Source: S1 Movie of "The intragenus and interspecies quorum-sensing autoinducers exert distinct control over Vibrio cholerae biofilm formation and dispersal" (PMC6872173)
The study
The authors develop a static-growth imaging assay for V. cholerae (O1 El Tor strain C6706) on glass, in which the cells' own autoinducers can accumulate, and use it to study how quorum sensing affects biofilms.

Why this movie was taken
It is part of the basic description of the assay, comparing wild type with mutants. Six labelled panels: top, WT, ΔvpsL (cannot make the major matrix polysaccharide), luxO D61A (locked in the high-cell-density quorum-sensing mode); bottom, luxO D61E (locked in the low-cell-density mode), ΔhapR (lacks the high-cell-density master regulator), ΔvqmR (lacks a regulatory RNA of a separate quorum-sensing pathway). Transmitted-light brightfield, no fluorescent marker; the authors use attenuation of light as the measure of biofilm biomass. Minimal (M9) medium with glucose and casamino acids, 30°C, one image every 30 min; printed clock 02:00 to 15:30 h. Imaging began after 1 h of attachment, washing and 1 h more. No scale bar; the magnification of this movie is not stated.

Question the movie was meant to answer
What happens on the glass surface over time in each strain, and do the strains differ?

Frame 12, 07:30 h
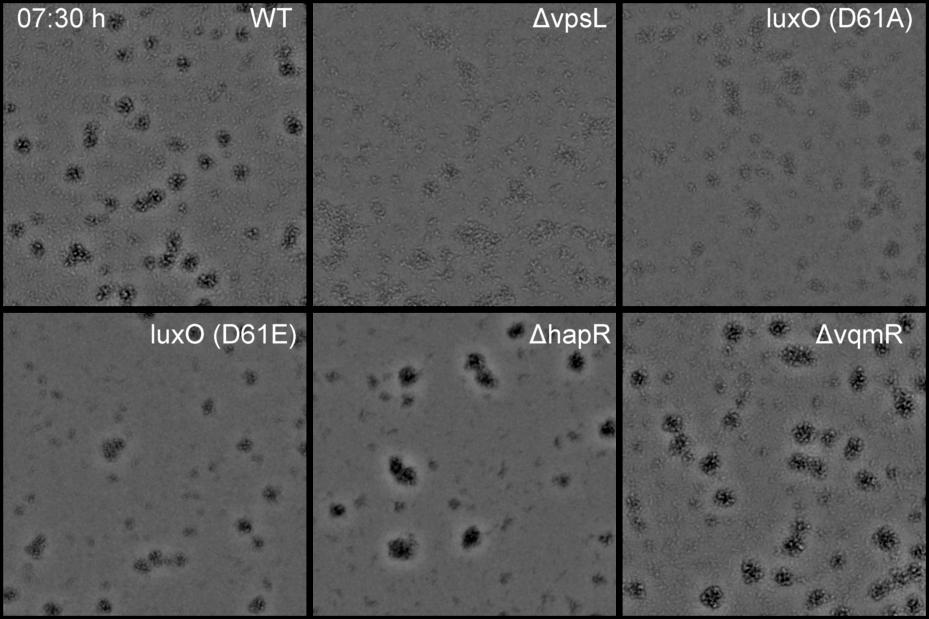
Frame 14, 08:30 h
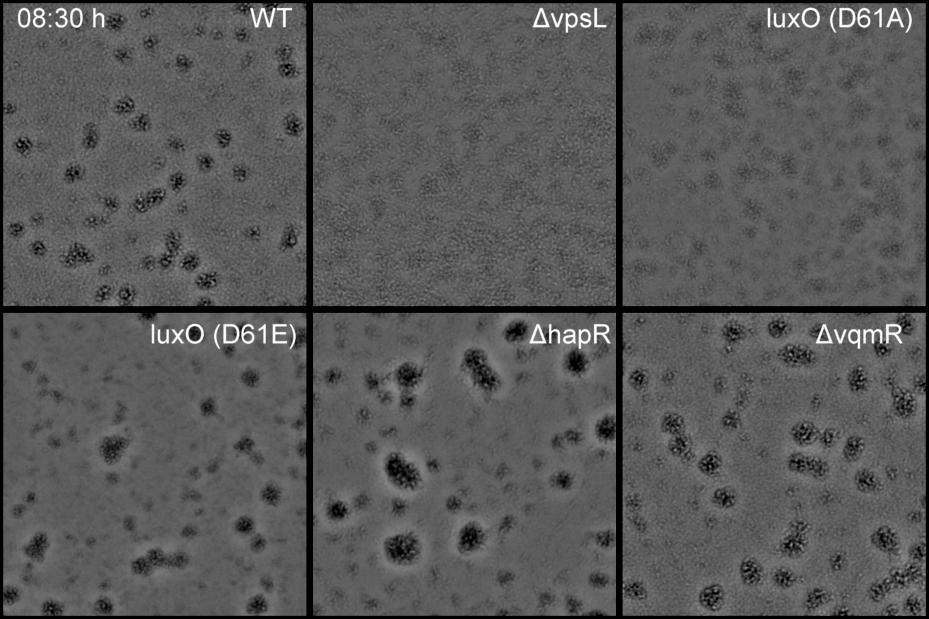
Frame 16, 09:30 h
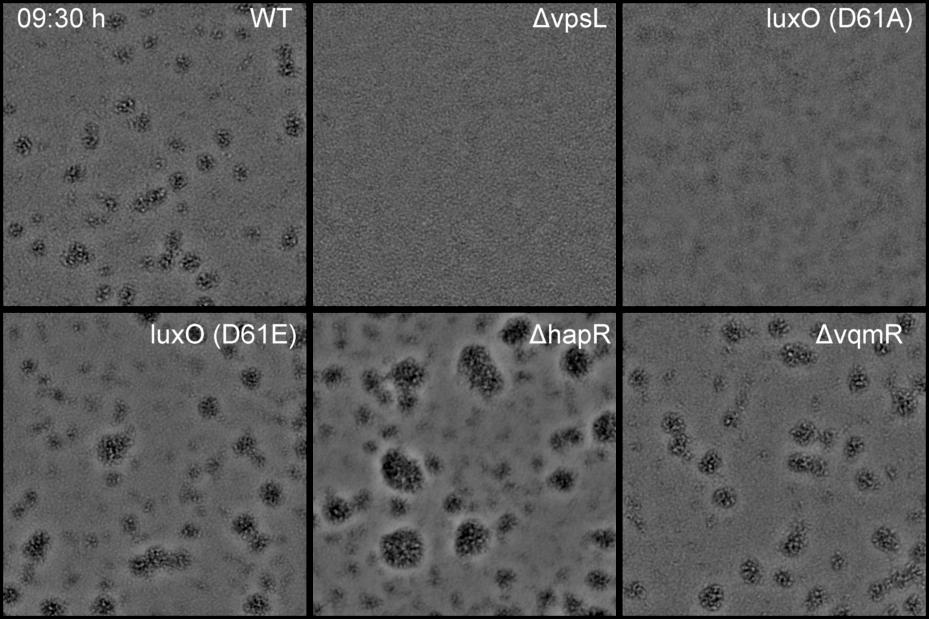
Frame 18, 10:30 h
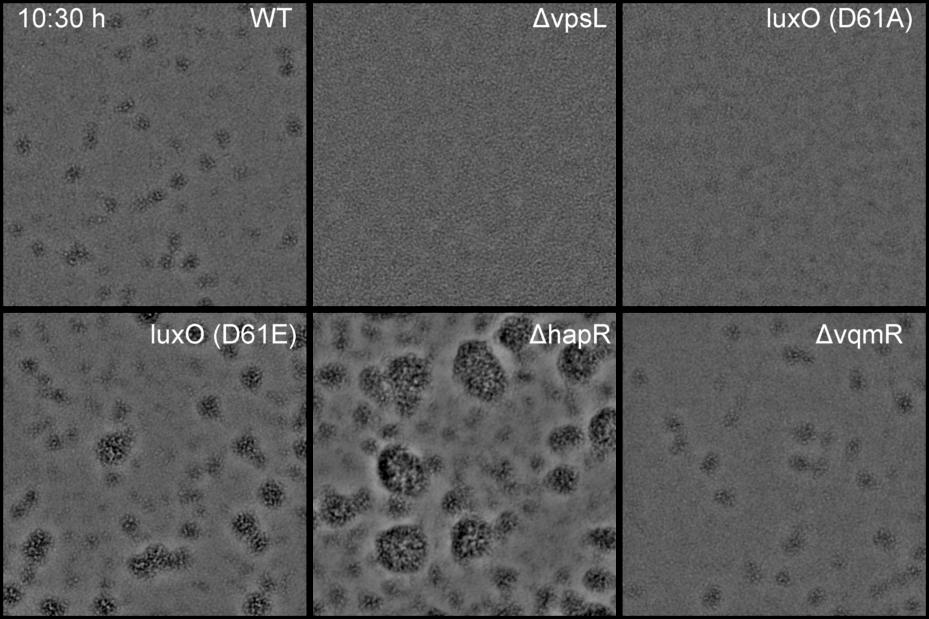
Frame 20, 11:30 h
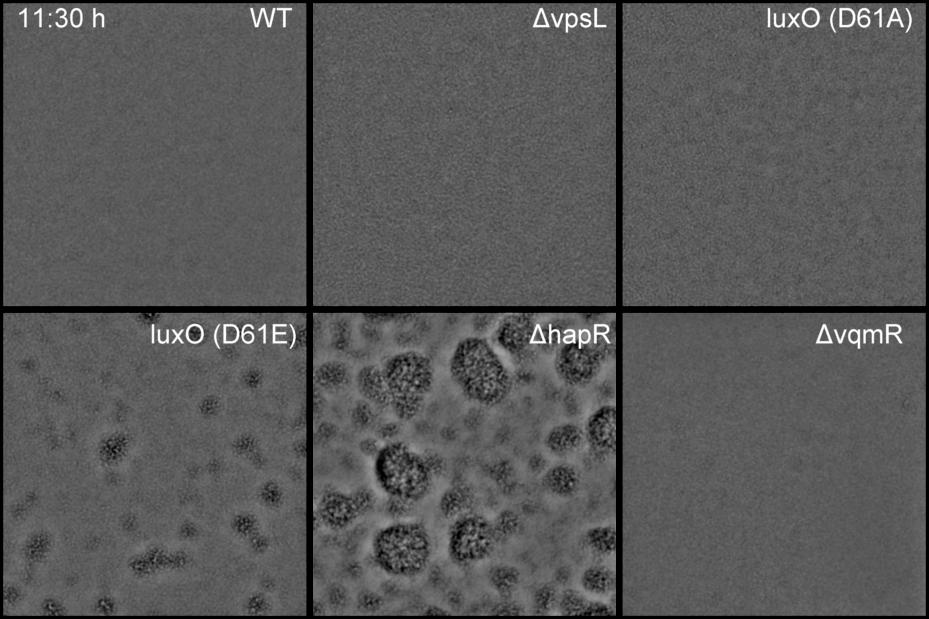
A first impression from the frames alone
One static culture runs the whole biofilm life cycle, and only the strain without HapR never empties. Frames: WT and ΔvqmR clusters plateau around 07:30-09:00, pale in place and are essentially gone by 11:30. ΔhapR clusters keep expanding until about 10:30 and are still present at 15:30. Knowledge: HapR represses matrix genes at high cell density. Inference: self-made autoinducers end the biofilm phase through HapR and empty existing clusters, which is more than blocking their formation. VqmR is not needed for this exit. Confound: ΔhapR started with fewer visible founders and reached larger clusters.

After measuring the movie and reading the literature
Cholera biofilm clusters empty unless HapR is missing
In one undisturbed culture, wild-type cholera bacteria build clusters on glass and then leave them, while bacteria lacking the regulator HapR keep most of theirs; the source paper already reports and plots this.

First, what was not tested. The movie has one field per strain, no founder-matched seeding and no return of HapR to mature clusters. It shows which strains keep clusters, not why.

Wild-type Vibrio cholerae builds clusters on glass and leaves them. Of 53 clusters seen at 08:00, none remained by my cut-off at 11:30; in ΔvqmR it was also 0 of 53. In ΔhapR, 52 of 55 remained at 11:30 and 47 of 55 at 15:30. Because ΔhapR clusters cover a third of their panel, I moved the same masks to random places: 36% passed, with a 99th percentile of 47%, against 85% observed. The smallest ΔhapR clusters persist too (15 of 18, against 0 of 16 in wild type), so size does not explain the difference. ΔhapR did start with fewer visible founders, and that is not fully excluded by the movie alone.

Three results go against the first reader's wording. luxO D61E also fails to empty: 18 of 45 clusters from 08:00 remain at 15:30. Eight of 55 ΔhapR clusters fall below the cut-off. And 'empty' depends on the cut-off: at a weaker one, 13 of 33 wild-type clusters first seen at 06:00 still leave a faint mark.

luxO D61E also limits the mechanism. It cannot answer autoinducers through LuxO, yet its area falls from 20.3% to 4.4%. The authors credit residual HapR and other Qrr targets. Single-synthase mutants have mild defects. HapR as a requirement is well supported; self-made autoinducers as the only signal are not. Starvation is a likely parallel input named in later work; its role here is inference.

The source paper reports all this. It says neither luxO D61E nor ΔhapR fully dispersed and cites this movie. Fig 2 plots every strain with replicates, S1 shows near-wild-type dispersal on restoring hapR, though later and with a residue, HapR rises before dispersal, and added AI-2 hastens dispersal in wild type but not luxO D61E.

One leftover: in S2, 22 of 26 former cluster sites stay darker than their surroundings among HapR-bright cells. In S1 the matching mark is present in wild type (15 of 53 sites) but unsupported in ΔvqmR. A matrix skeleton and non-dispersing core cells are already in print. The finding is sound, ordinary and belongs to the source paper.

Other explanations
1. Few founders or large clusters protect ΔhapR; about 4% as the whole cause. For: fewer visible founders. Against: 15 of 18 of the smallest ΔhapR clusters persist, 0 of 16 in WT; complementation. Not fully closed, since founder density was not matched.
2. Crowding makes any site look occupied; about 2%. For: shifted masks pass at 36% in ΔhapR. Against: observed 47 of 55 (85%) exceeds the 99th percentile of 47%.
3. Focus, drift or display scaling; about 1%. For: background is flattened (median 91-95), so turbidity cannot be read. Against: in-place fading over about 2 h, adaptive focus, 40 µm stacks, replicates.
4. Masking by equally dense swimmers; about 5% as whole cause. For: S2 HapR signal outside clusters exceeds inside after 10:30. Against: 63x images show clusters coming apart (Fig 2A).
5. Starvation (RpoS) as co-trigger; about 60%, compatible with the main account. For: ΔhapR growth halts near WT loss; a later paper lists it. Not tested here.
6. Residual HapR and other Qrr targets explain luxO D61E dispersal: the authors' account, not tested in the movie.

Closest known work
PMC6872173 (source; opened): same result from the same movie with replicates, complementation and autoinducer tests. Nothing is left as new in the finding; only the first reader's 'only' differs, and it is wrong.
PMC8079147 (opened in passages): same assay; lists RpoS starvation, CAI-1/AI-2, DbfS/DbfR and polyamines as dispersal inputs; says quorum-sensing-deficient strains likely cannot disperse.
PMC7768729 (opened in passages): dispersal screen, about 6% of WT biomass left at 16 h; no hapR match.
PMC11627390 (opened in passages): non-dispersing core cells in WT.
PMC11695861 (opened in passages): cites a 'skeleton' left by leaving cells, presumed VPS.
PMC5678073 (Singh 2017): not in the open collection, not read.

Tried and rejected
Repeated frames (none identical). Drift or focus loss. Size effect and crowding null: both fail to explain persistence. 'Only ΔhapR never empties': rejected, 18 of 45 luxO D61E clusters remain. Footprint in S1 as proof of a skeleton: not accepted; ΔvqmR fails (9 of 55 against 7 of 55 early) and WT contrast dips to -0.2 near 12:30 before reaching -1.1.

